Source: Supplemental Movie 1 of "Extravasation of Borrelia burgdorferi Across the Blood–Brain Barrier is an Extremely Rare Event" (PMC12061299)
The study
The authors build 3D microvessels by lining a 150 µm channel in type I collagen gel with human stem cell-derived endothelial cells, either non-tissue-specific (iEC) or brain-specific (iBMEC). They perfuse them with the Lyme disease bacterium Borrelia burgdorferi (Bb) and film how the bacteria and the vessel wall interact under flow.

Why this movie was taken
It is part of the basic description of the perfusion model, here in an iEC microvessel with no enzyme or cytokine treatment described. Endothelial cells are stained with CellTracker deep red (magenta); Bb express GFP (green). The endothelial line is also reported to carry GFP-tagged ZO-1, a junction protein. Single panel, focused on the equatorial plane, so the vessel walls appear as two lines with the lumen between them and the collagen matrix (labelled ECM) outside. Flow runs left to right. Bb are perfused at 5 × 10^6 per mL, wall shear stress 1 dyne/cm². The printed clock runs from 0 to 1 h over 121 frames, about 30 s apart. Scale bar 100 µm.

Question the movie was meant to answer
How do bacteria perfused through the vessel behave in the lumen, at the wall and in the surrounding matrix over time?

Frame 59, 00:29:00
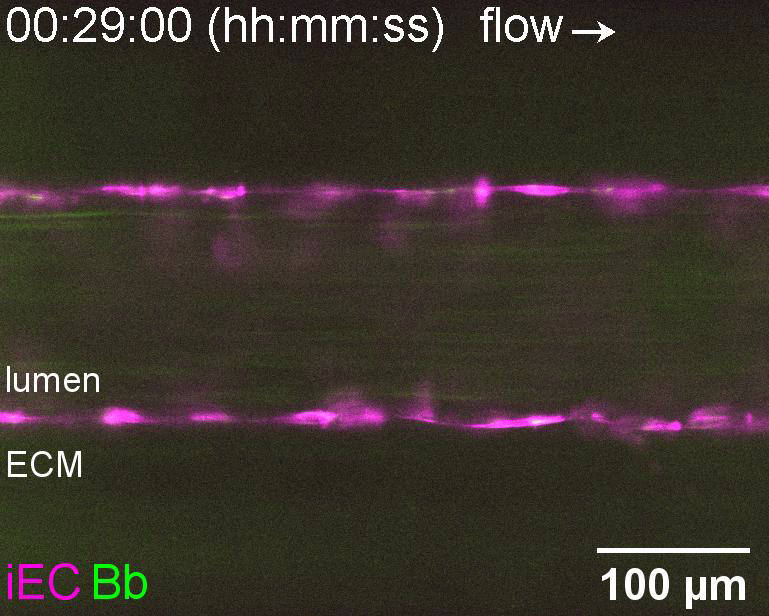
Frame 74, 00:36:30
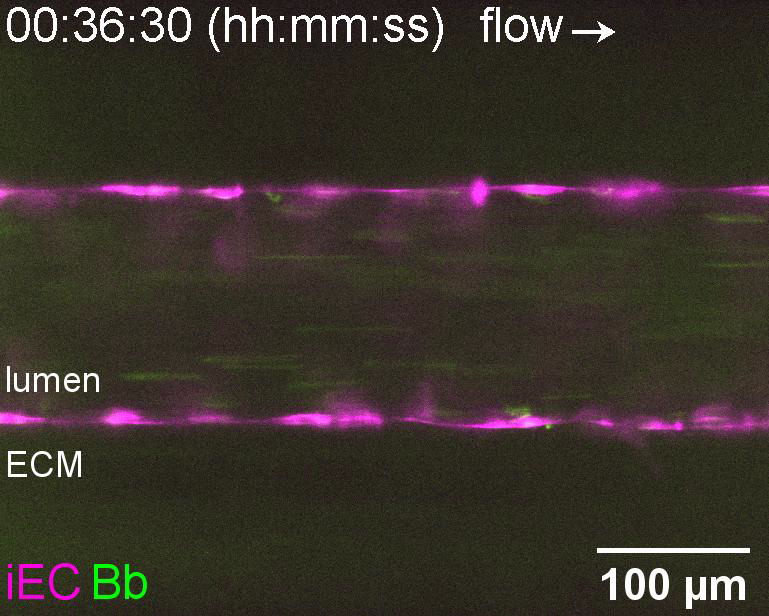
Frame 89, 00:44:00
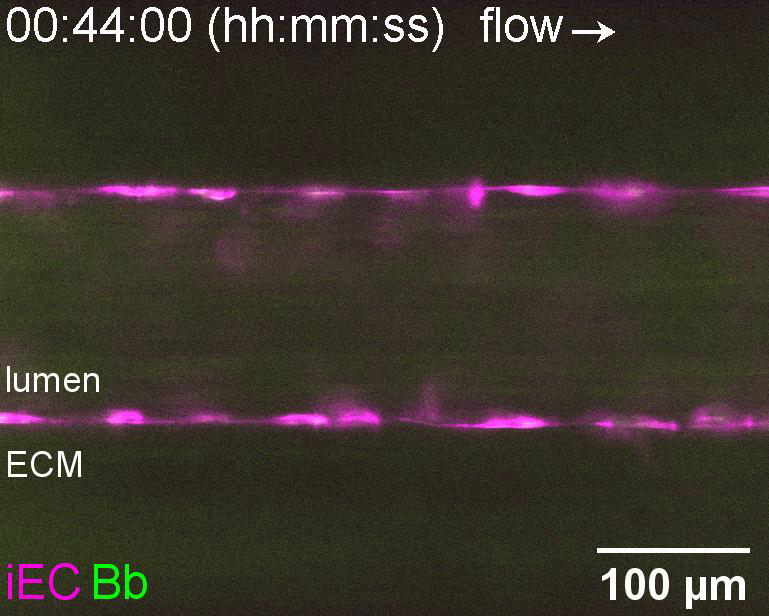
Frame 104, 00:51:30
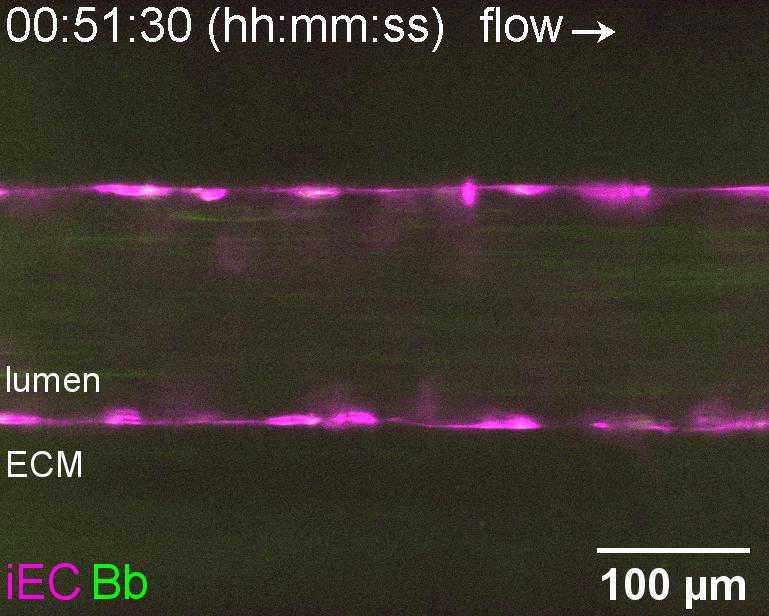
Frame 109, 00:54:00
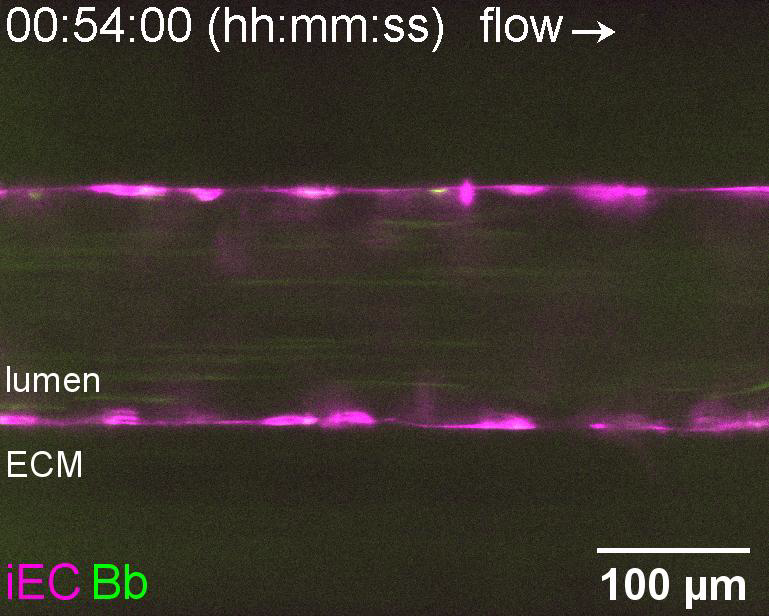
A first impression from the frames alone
Candidate crossing: a bacterium parked at a cell tip, then rods in the adjacent collagen within about a minute. Seen: a GFP spot sits at the elongated cell's downstream tip from 35:30 to 36:30, and at 36:30 a stack of short GFP segments lies on the luminal face of the same cell. At 37:00-37:30 a blurred body and then a crisp bent rod appear in collagen slightly downstream, 27 µm out at 37:30. A rod lies along the tip at 39:00, and deeper spots follow to 41:30. Known: Borrelia swims micrometres per second, so this distance is feasible in 30-60 s. Inference: this is the movie's closest approach to dwelling at a cell end followed by exit. Identity between frames is not established, and spots already lay outside this cell at 34:30-35:00.

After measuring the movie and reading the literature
Bacterium at cell edge, others already outside
A glowing Lyme bacterium does sit at the edge of a vessel-lining cell just before one appears in the gel outside, but bacteria were already in that gel a minute earlier, so the film cannot tell a crossing from an escaped bacterium coming back to the wall.

Three tests the story needs could not be run: following one bacterium between frames, measuring its depth, and placing it on one side of the wall. The film has one plane and one frame per 30 s. What follows is one cell in one movie.

The reader's sightings are real. A compact GFP body sits at the downstream tip of the elongated cell in f72-74. It is gone in f75, when a blurred body appears in the collagen, and a crisp bent rod follows 26.5 µm outside the wall at f76. A rod lies along the tip at f79, and collagen bodies follow in f80-84.

The order weakens the crossing story. Collagen bodies were already below this cell at f70-71. The reader mentioned them, and they mean that a bacterium was outside before the supposed exit. Wall events at f64 and f66, the latter with green spilling below the cell, are equally good moments for a crossing.

A return from the gel is my leading reading, at about 40%. A collagen body preceded 3 of 3 clear tip episodes within 90 s, and tip signal and collagen bodies never coincide in f70-84. But collagen bodies also followed 2 of 3 of those episodes within 30 s. With two faint gap signals the counts become 3 of 5 before and 4 of 5 after, which does not favour a return. The exclusion was noticed after looking, and it fails if fainter green elsewhere in the cell is counted. The gel-side lean at f72-79 is close to the displacement between colours and is absent at f97, f100 and f117.

A second bacterium was involved. The luminal stack at f74 is followed by extra green within the cell outline at f75-78, then by the tip rod at f79, which could be a separate crossing.

Other movies show the limits. In Movie S5, filmed every second, collagen bacteria swim several µm per second, and a wall spot stays put while a collagen bacterium comes and goes nearby. In Movie S7 a crossing is followed continuously for minutes; nothing comparable exists here.

The source paper reports crossings of this kind and duration. The nearest opened paper, from the same laboratory, tracks bacteria inoculated in gel making back-and-forth cycles at the wall in 14 of 19 events before entering at junctions. All that could be new is that escaped bacteria do the same, and that is not shown.

So the observation is confirmed, a crossing somewhere here remains possible (about 40% for rivals 1 and 2 together), and the film does not decide. Fast volumetric imaging with a junction marker would.

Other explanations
1. The reader's crossing (about 20%): the tip bacterium of f72-74 leaves into collagen at f75-76. For: the spot vanishes as a collagen body appears 24 µm away; the 1-1.5 min dwell fits the paper's 105 ± 126 s; Movie S7 shows a crossing beside a cell edge over about 8.5 min. Against: collagen bodies at f70-71 came first, so one was available without a crossing.

2. A different crossing (about 20%): either at f64-66, or the luminal bacterium of f74 docks (f75-78), reaches the tip (f79) and exits (f80-84). For: green inside the cell is raised in f75-78 and falls as the tip rod appears; green spills below the cell at f66. Against: a collagen bacterium was already present at f75-76; on, in or over the cell cannot be told apart. A crossing at f64-66 could also have supplied the bacterium in the leading explanation.

3. Coincidence (about 18%): an adherent bacterium detaches while unrelated collagen bacteria pass through focus. For: in Movie S5 at 1 frame/s a wall spot stays near x≈527 for 60 s while a collagen bacterium about 40 µm away appears, drifts and leaves; Movie S2, stated to be the same vessel, shows bodies outside the vessel outline in its first frame; the paper says most adherent Bb detach. Against: 5 of 6 lower-wall collagen clusters lie near one gap, though this is not significant when f70-84 counts once.

4. Artefact (about 2%): repeated frames, ZO-1 bleed-through or noise. No consecutive frames repeat; the rods are compact, moving and reach peak 115; the static green patch in the cell is distinct from them.

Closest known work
PMC9762293 (opened; same laboratory, dermal microvessel, Bb inoculated in the ECM): nearest. Bb reach the wall from the ECM, make back-and-forth cycles in 14 of 19 analysed events, usually within a cell length, and cross only at cell-cell junctions; about 109 contacts/h, 2.33% leading to entry; 5.1 µm/s in ECM. Same: collagen-side probing beside a cell. Left as new, if true: that Bb which first escaped from flow do this on the vessel they left. That is not shown here.

PMC2408724 (opened): intravital escape, 83% through junctions, mean 10.8 min with fast first and last phases; extravascular Bb run back and forth near vessels at up to 4 µm/s. Differs: in vivo, PECAM-1 marker, 4D.

PMC11792520 (opened): transcellular entry in static monolayers, so a crossing near a cell end cannot be assumed junctional.

PMC4686178 (opened by keyword only): P66 and vascular transmigration in knee; not this sequence.

PMC12546650 (abstract only): transcellular and paracellular passage by volume EM. PMC8437435, PMC9827561 (abstract only): leukocyte exit hotspots.

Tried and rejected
- Consecutive repeated frames: none.
- Luminal versus basal from the spot-to-cell offset: inconclusive after the 0.6-1.2 µm colour displacement.
- Exit or visit hotspot at this gap: p≈0.01 or 0.19 depending on independence; not claimed.
- Order as a test of direction: 3 of 3 before and 2 of 3 after (clear), 3 of 5 and 4 of 5 (with faint); does not discriminate.
- Movie S5 as the same vessel by wall profile: correlations at most 0.59 with inconsistent shifts, no conclusion.
- First Movie S5 wall-spot measurement used the wrong box; corrected in a check.
- Whole-movie dwell-then-collagen test: not informative; too few collagen clusters and too many streak and cell-motion false positives at the wall.

